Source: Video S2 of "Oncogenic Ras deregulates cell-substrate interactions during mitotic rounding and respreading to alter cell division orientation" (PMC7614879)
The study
The authors use MCF10A cells, a non-transformed human epithelial line, carrying an inducible ER-HRas V12 fusion. Adding 4-OH-tamoxifen (4-OHT) switches on oncogenic Ras signalling; ethanol is the control. They ask what short-term Ras activation does to cells as they leave mitosis and spread again on the substrate.

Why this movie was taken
Videos S1 and S2 accompany the cell-shape analysis, in which LifeAct-GFP was used to follow the cell margin. LifeAct-GFP labels filamentous actin, shown in grey. The file has no descriptive caption; by file order S1 is probably the ethanol control and S2 the 4-OHT (Ras V12) cell, but this is not stated. Single panel, live fluorescence imaging, probably on fibronectin-coated glass. The printed clock runs from 0 to 84 min over 29 frames, so about 3 min per frame. The scale bar length is not given. Neighbouring cells are partly in view.

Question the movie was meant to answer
How do the shape and margin of the cell change through division, and how do the daughters' shapes and positions compare with the mother's?

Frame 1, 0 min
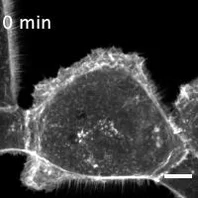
This MCF10A epithelial cell is still flat and spread, attached to neighbours on two sides, and has not begun to round up for mitosis. Its shape depends on actin: branched, Arp2/3-driven networks typically push thin lamellipodia outward, myosin-bearing bundles pull the margin inward, and integrin adhesions and cell–cell junctions hold it in place. LifeAct-GFP shows these modules side by side. Along the free edge the cell carries a ruffled, actin-rich lamellipodium, bounded behind by a brighter arc where the thin sheet meets the thicker cell body. The opposite edge is instead drawn into a smooth, taut cable, with fine fibres beyond it that are probably retraction fibres or filopodia; a small ruffling lobe protrudes at one end. Actin lines the contacts with neighbours, and the interior puncta may be actin on endosomes or other vesicles.

In other adherent cells, mitotic entry dismantles most adhesions and builds a stiff, contractile cortex, while retraction fibres keep a record of the spread footprint that guides the daughters' respreading. The experiment asks how oncogenic Ras, which can act through ERK and on actomyosin, alters that cycle. This is probably the Ras-activated cell, but one frame cannot show a Ras effect, and the cell's cycle stage is not directly marked.

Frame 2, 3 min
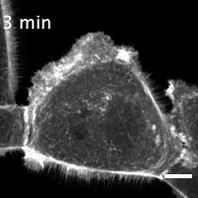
The cell is still spread, but its margin is being remodelled in opposite directions within 3 min. At the apex of the free edge, actin polymerization, probably Arp2/3-driven, has pushed out a broad, thin lobe. Just beside it, actin is concentrated in a dense patch, probably a ruffle folding back where protrusion outran adhesion.

Elsewhere the cell is pulling in. The small ruffling lobe near one junction has collapsed into a compact, actin-dense wedge. The taut edge has moved slightly inward, leaving longer and more numerous fibres, which favours retraction fibres over filopodia there. The margin toward the right-hand neighbour has also withdrawn, while both cell contacts hold.

The cell body's outline looks rounder, with curved actin bundles at its lower corner. This could be the start of mitotic rounding, but ordinary protrusion–retraction cycling fits equally well. The central puncta have rearranged, consistent with mobile vesicles or a small focal shift.

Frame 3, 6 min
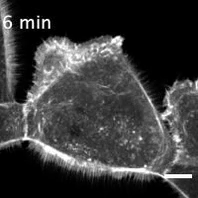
The cell is still spread and is redistributing its protrusive activity. Actin assembly, probably Arp2/3-driven, has pushed a new lobe outward on the left shoulder of the free edge, while the apical lobe has drawn back slightly and filled with dense, curved and ring-like actin. These look like folded ruffles, perhaps macropinocytic cups, which oncogenic Ras promotes in other cells, though normal epithelial cells also make them. The dense patch beside the apex has given way to a bright ruffle at the lobe's corner.

The taut edge has moved further inward near the left-hand neighbour, and its wedge has spread into a fringe of fibres, supporting retraction there. That neighbour's margin shifts too, so the intact junction probably transmits tension between them. Gaps persist along the right-hand boundary, although its lower end stays connected.

The rounder outline noted earlier now looks like ordinary remodelling: the cell body is more angular, with no clear mitotic rounding. New fine interior filaments and shifted puncta may reflect cortical remodelling and vesicle movement, or a focal change.

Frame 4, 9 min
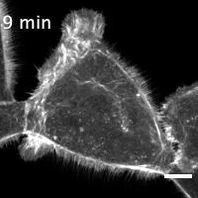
The cell has concentrated its advance into one narrow front. Where the notch lay between the two lobes, actin assembly has driven out a fan-shaped lamellipodium, advancing more than one scale-bar length in 3 min. Rib-like bundles within it suggest parallel filaments embedded in a branched network. The flanking lobes have meanwhile withdrawn: the left shoulder has collapsed into dense strands along the margin, and the corner ruffle and apical rings are gone. Protrusions probably compete for Rac activity and actin subunits, with membrane tension restraining the losers.

A second, smaller fan has emerged beside the left-hand junction, across the retraction fibres, so the taut edge can still protrude locally. The rest of that cable has shifted slightly inward, and both neighbour contacts hold.

The interior filaments have gathered into a clearer curved bundle, favouring real actin assembly or bundling over a focal change alone. The cell remains spread and angular, without mitotic rounding.

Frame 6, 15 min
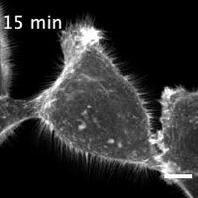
The cell has switched from local protrusion to retraction around nearly its whole margin, probably as mitotic rounding gets under way: its spread area fell by more than a third between 9 and 15 min, to about half of the 0 min value. The main fan still stood at 12 min, already thickening at its base, but by 15 min it had collapsed into a very dense actin patch ringed by fibres. The small fan beside the left-hand junction shrank, then vanished. Long retraction fibres now line most of the free margin, and more of them span the widened gap to the right-hand neighbour.

The cable along the lower edge has thinned and dimmed, and the interior bundle, strongest at 12 min, has faded. In other cells, Cdk1–cyclin B1 disassembles focal adhesions at mitotic entry (PMC9106588) and Ect2–RhoA builds a stiff cortex (PMC3763371), which would fit here. The left contact has narrowed to a neck and lost its distinct junctional line, but both neighbours remain attached. Larger interior puncta may be vesicles.

My 6 min reading of ordinary remodelling now looks less likely, though no DNA marker confirms mitosis.

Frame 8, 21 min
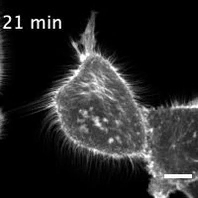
The cell is now rounding strongly, pulling its body inward while thin tethers keep hold of the old footprint, which strengthens the case for mitotic entry. The left-hand contact gave way in two steps: by 18 min it had been drawn into a few parallel strands, and by 21 min the cell body had recoiled from it, leaving only long, faint fibres. The left neighbour's margin also pulled back, so tension was probably released on both sides. The right-hand contact held, and its gaps closed as the neighbour's edge shifted in.

The dense apical patch shrank to a small knot at the base of an actin-rich tail, probably a late-retracting, still-anchored remnant of the fan. Around the body, a more continuous actin rim has replaced the stretched bundles, consistent with RhoA-driven cortical contractility.

Interior filaments, which I described as faded at 15 min, have reassembled into a crisscross mesh, so that fading did not mark lasting disassembly. The puncta have multiplied and clustered; their identity is uncertain.

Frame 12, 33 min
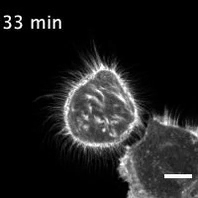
The cell is completing its rounding: cortical tension is pulling a spread footprint into a compact body, now about a third smaller in area than at 21 min and near a quarter of its 0 min area, with most of the loss before 30 min. A thick, continuous actin rim encloses it, consistent with RhoA–myosin contraction. Retraction fibres radiate almost all the way round, so traces of the old adhesions persist. The apical tail thinned to spikes, leaving one fine fibre and a blunt corner.

The right-hand contact, whose gaps had closed at 21 min, did not stay closed. It was stretched into parallel tethers by 24 min, opened from its lower end upward, and is now bridged only by fine fibres. The neighbour withdraws its upper corner but extends an actin-rich lamella toward the space below the rounding cell.

The interior mesh has condensed into fewer, thicker curved bundles and elongated clumps. These may be remaining basal actin or cytoplasmic mitotic actin cables; the cell's growing height could also change the optical section. The shape strongly favours mitosis, but there is no elongation or furrow yet.

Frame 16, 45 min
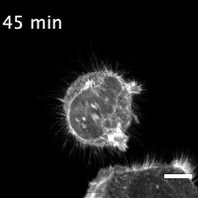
The mitotic cell first finishes detaching, then abruptly becomes protrusive on one side. By 36 min no visible bridge joins it to the right-hand neighbour, whose upper margin keeps withdrawing while its lamella advances below. The cell's outline becomes nearly circular by 42 min with little further loss of area, so this last step mostly smooths a body that had already drawn in. The actin rim widens into textured crescents around a smooth central zone that shrinks by roughly 30% between 36 and 45 min, probably cell body overhanging a shrinking basal contact. Interior bundles shorten to a few spots, fitting disassembly of basal actin, though an optical-section change remains possible.

Between 42 and 45 min, two dense actin protrusions erupt on the side that faced the neighbour, while retraction fibres persist elsewhere. Their ragged, actin-filled form suggests ruffles or early respreading more than smooth fresh blebs; polar blebbing at anaphase is an alternative. Cortical relaxation with local Rac-driven assembly could explain them; in other cells the cortex softens at the poles in anaphase, and polar Arp2/3 can assist respreading (PMC8490981). The central zone is lobed, but the outer margin shows no clear furrow, and without DNA or a control cell, neither anaphase nor a Ras effect is established.

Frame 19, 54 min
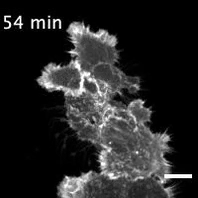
The cell is now dividing and respreading at once: cortical contraction appears to be partitioning it into two daughters while Arp2/3-type actin assembly probably drives broad lamellipodia outward. The lower protrusion from 45 min crossed the gap to the neighbour below by 48 min, with dense actin at the contact, then widened, so early respreading fits better than polar blebbing. This neighbour is the former right-hand one, which had moved beneath the mother while its facing margin drew back, so the daughter rather than the neighbour closed the gap. By 51 min, actin arcs outlined two rounded bodies with a curved band between them, probably the cytokinetic cleft. Separation is not yet demonstrated.

The upper daughter's right-hand lobe was already out at 45 min; its top and left lobes appear between 48 and 51 min and keep extending to 54 min, while the right-hand lobe shrinks. In the lower daughter, the sharp body outline gives way to a flatter, filament-streaked sheet, and its contact actin thins to patches, perhaps as a junction begins forming. The upper daughter's left lobe reaches over old upper-left retraction fibres, but those at the lower left remain unused, so respreading is selective. Ras could promote this through ERK or Rac, but a control is needed.

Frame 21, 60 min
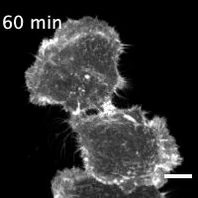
The two daughters are now distinct, flattening cells, and the boundary between them is narrowing to a few links. Most of this happens by 57 min. The upper daughter's top and left lobes fuse into one broad sheet, and the dense actin lines that separated them at 54 min largely vanish, so those lines were probably folds or cell-body edges within one daughter rather than the cleft. A dense fold remains at the notch between the lobes, and by 60 min it is reduced to a marginal patch as an actin arc forms behind the leading lamellipodium.

Between the daughters, actin gathers at the waist by 57 min. A gap then opens there, flanked by actin-rich bridges, consistent with late cytokinesis and beginning junction assembly; without a midbody marker, abscission cannot be judged.

The lower daughter extends its right-hand lamellipodium, while actin along its contact with the lower neighbour becomes a continuous, then beaded line, which supports a forming junction, though overlapping ruffles remain possible. Fibres on the left still lie beyond both cells.

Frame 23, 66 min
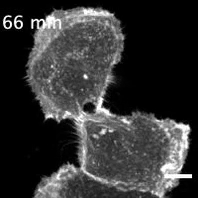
The daughters are changing from separate ruffling lobes to coherent cells with distinct fronts and tensed edges. In the upper daughter, actin assembly fills in the notch by 63 min, and the lamellipodium then advances at the top, with a continuous actin arc behind it. Its lower-left lobe becomes a scalloped corner and its right side straightens toward the waist, suggesting that contractility is shaping the non-advancing sides.

The gap between the daughters persists but turns from irregular to round, probably as its actin-rich rim comes under even tension. Fibres now run through the left-hand link, so the sisters remain mechanically coupled, though abscission still cannot be judged.

The lower daughter's left edge tightens into a smooth cable, while the long fibres beyond it shorten and fade. Its right-hand front gains an angular corner and folds into a dense ruffle at its base, so assembly probably exceeds adhesion there. The beaded lower contact resolves into paired lines, favouring a junction over overlapping ruffles. By 66 min it also carries a row of bright puncta near its sister, while the upper daughter has kept a single one, perhaps actin-coated vesicles.

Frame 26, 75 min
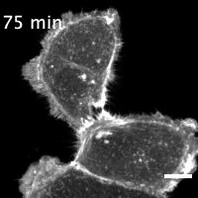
The upper daughter is now reining in protrusion and building contractile margins, while the lower one still edges outward on its far side and their shared contact is remodelled. In the upper daughter, the broad top-left lamellipodium shrinks by 69 min, leaving a spiky fringe at 72 min, when its area is about 13% below that at 66 min, and continuous actin cables around a narrower body by 75 min. Only then does a small lobe push out on its left flank, so local assembly persists. The lower daughter's top ruffles give way to an arc, with bundles curving around the corner nearest its sister, probably myosin-loaded; dense ruffling remains on its far side.

The scalloped corner is absorbed into the sister contact, and from 72 min comb-like actin lines the interface. The gap shrinks and breaks into irregular spaces, so the rounding I attributed to even tension was temporary. Interdigitating protrusions may be building a junction, though abscission remains unresolved. The lower neighbour contact condenses to mainly one line, consistent with junction maturation. The lower daughter's puncta persist as a cluster, and the upper daughter's single one is joined by several more by 72 min; they may be actin-coated vesicles.

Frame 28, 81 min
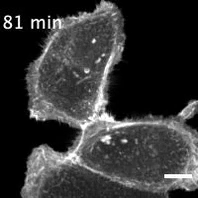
The daughters are closing their shared contact while the upper one resumes spreading, so its reining-in by 75 min was a pause. Its left-flank protrusion shifts toward its sister: dense ruffles line the lower flank at 78 min, then settle by 81 min into a broad lamella with a spiky, actin-rich corner. The top corner also advances, suggesting that local Rac–Arp2/3 activity has restarted at both ends, while the thick cable on the right side persists, probably under myosin tension.

The gap between the sisters shrinks to small pores, then is no longer visible by 81 min, leaving dense, serrated actin; this supports junction building by interdigitating protrusions, though abscission remains unresolved.

The lower daughter's corner bundles thin as its upper cable strengthens. Its far-side ruffle flares at 78 min and collapses; a finger-like process now meets that corner, of uncertain origin.

One punctum in the upper daughter shows an actin ring at 78 min and only a partial one at 81 min, which favours a coated vesicle, perhaps a macropinosome, although it is small enough that a cluster could look similar.

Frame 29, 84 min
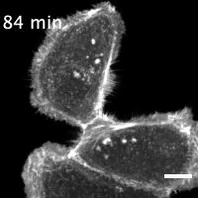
The sisters are consolidating their contact: its dense, serrated actin has resolved into a short, thin line ending in a bright vertex. This favours the interdigitating protrusions I proposed settling into a junction, though without a cadherin or midbody marker neither adhesion nor abscission is shown.

The upper daughter redistributes its spreading. Its spiky lower corner draws back and rounds off, while a narrow lamellipodium spreads up the left flank, where a cable had bounded the cell. Its right-side cable straightens above a comb of fine fibres, probably retraction fibres under myosin tension.

In the lower daughter, bundles fan out again beside its sister, so their thinning at 81 min was temporary. Its upper margin advances into a ragged lobe where the finger-like process had been; whether they merged is unclear. The ring is gone, leaving compact puncta.

The movie ends with two polarized, flattened daughters set at an angle and joined only narrowly, each with its own fronts and cables rather than the mother's margin restored. A Ras effect still requires the control.

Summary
This cell's shape reflects a balance between actin-driven protrusion, contractility and adhesion, and division resets that balance. From 0 to 12 min the flat mother redirected its protrusion, ending in one narrow fan. By 15 min the fan had collapsed, retraction fibres lined most of the margin and about half the spread area was gone. The left neighbour contact broke by 21 min and the right by 36 min. Most area loss was over by 30 min and the body was nearly circular by 42 min, probably through RhoA–myosin tension, while fibres still marked the old footprint.

Ragged protrusions appeared on one side at 45 min, and two bodies were apparent by 51 min, so respreading overlapped with division. The daughters were distinct by 57–60 min. They spread lamellipodia, probably Arp2/3-driven, until about 66 min; the upper one then drew in and built tense cables by 75 min while the lower kept extending on its far side. The upper daughter resumed spreading as the gap between the sisters closed by 81 min. At 84 min they were polarized and narrowly joined, and a probable junction linked the lower one to the neighbour its mother had released on the right.

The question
Partly answered. The margin went from broad and ruffled (0 min), through a fan (9 min), to a fibre-fringed, nearly round body of about a quarter of the starting area (30–42 min), then to two margins with separate fronts and cables (66, 84 min). Each daughter covered roughly 40–45% of the mother's starting area, about 85% together. They did not refill her outline: one lies above, reaching where the fan had been, the other at lower right, and much of the lower-left footprint stays empty or is taken by a neighbour. The mother was nearly equiaxed at 0 min (aspect ratio about 1.2), but the line joining the daughters lay within about 15° of her long axis as she retracted (9–21 min). The field is stable from 45 to 75 min; earlier drift could not be measured. In the companion cell (Video S1, probably ethanol, not stated), the mother stayed elongated (aspect ratio about 2.4) until she divided. That contrast fits the stronger mitotic rounding reported for Ras in this cell line (PMC7063569), but one cell each, of different starting shape and without stated treatment, cannot show a Ras effect.

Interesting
1. Respreading began on the side that had faced the right-hand neighbour. The upper daughter later spread over the upper-left fibres, but the lower-left ones were never used. Local Rac activation or neighbour cues may override adhesion memory. First protrusions were also one-sided in the Video S1 cell, on its fibre-bearing side, so one-sidedness alone need not reflect Ras. The asymmetry is clear; its cause is a guess. Rac biosensors, integrin imaging and isolated cells on micropatterns would test it.

2. The right-hand neighbour moved beneath the mother as she rounded: its leading lamella advanced while the margin facing her withdrew. The lower daughter's protrusion then crossed the gap and met it by 48 min. Lost contact or released tension may trigger the neighbour's migration, and its new position may influence where the daughter settles. The timing is suggestive, but independent migration is possible. Cutting the contact by laser in interphase, or depleting E-cadherin, would test this.

3. Bright actin puncta were present in both daughters by about 66 min, while they were still spreading, and one looked ring-like at 78 min. They could be macropinosomes formed from ruffles, which Ras might enhance. My confidence is low, because podosome-like structures or LifeAct aggregates could look similar, and the Video S1 cell carried large puncta before and after division. Fluorescent dextran uptake, Rab5 and cortactin markers, and ethanol controls would distinguish these.

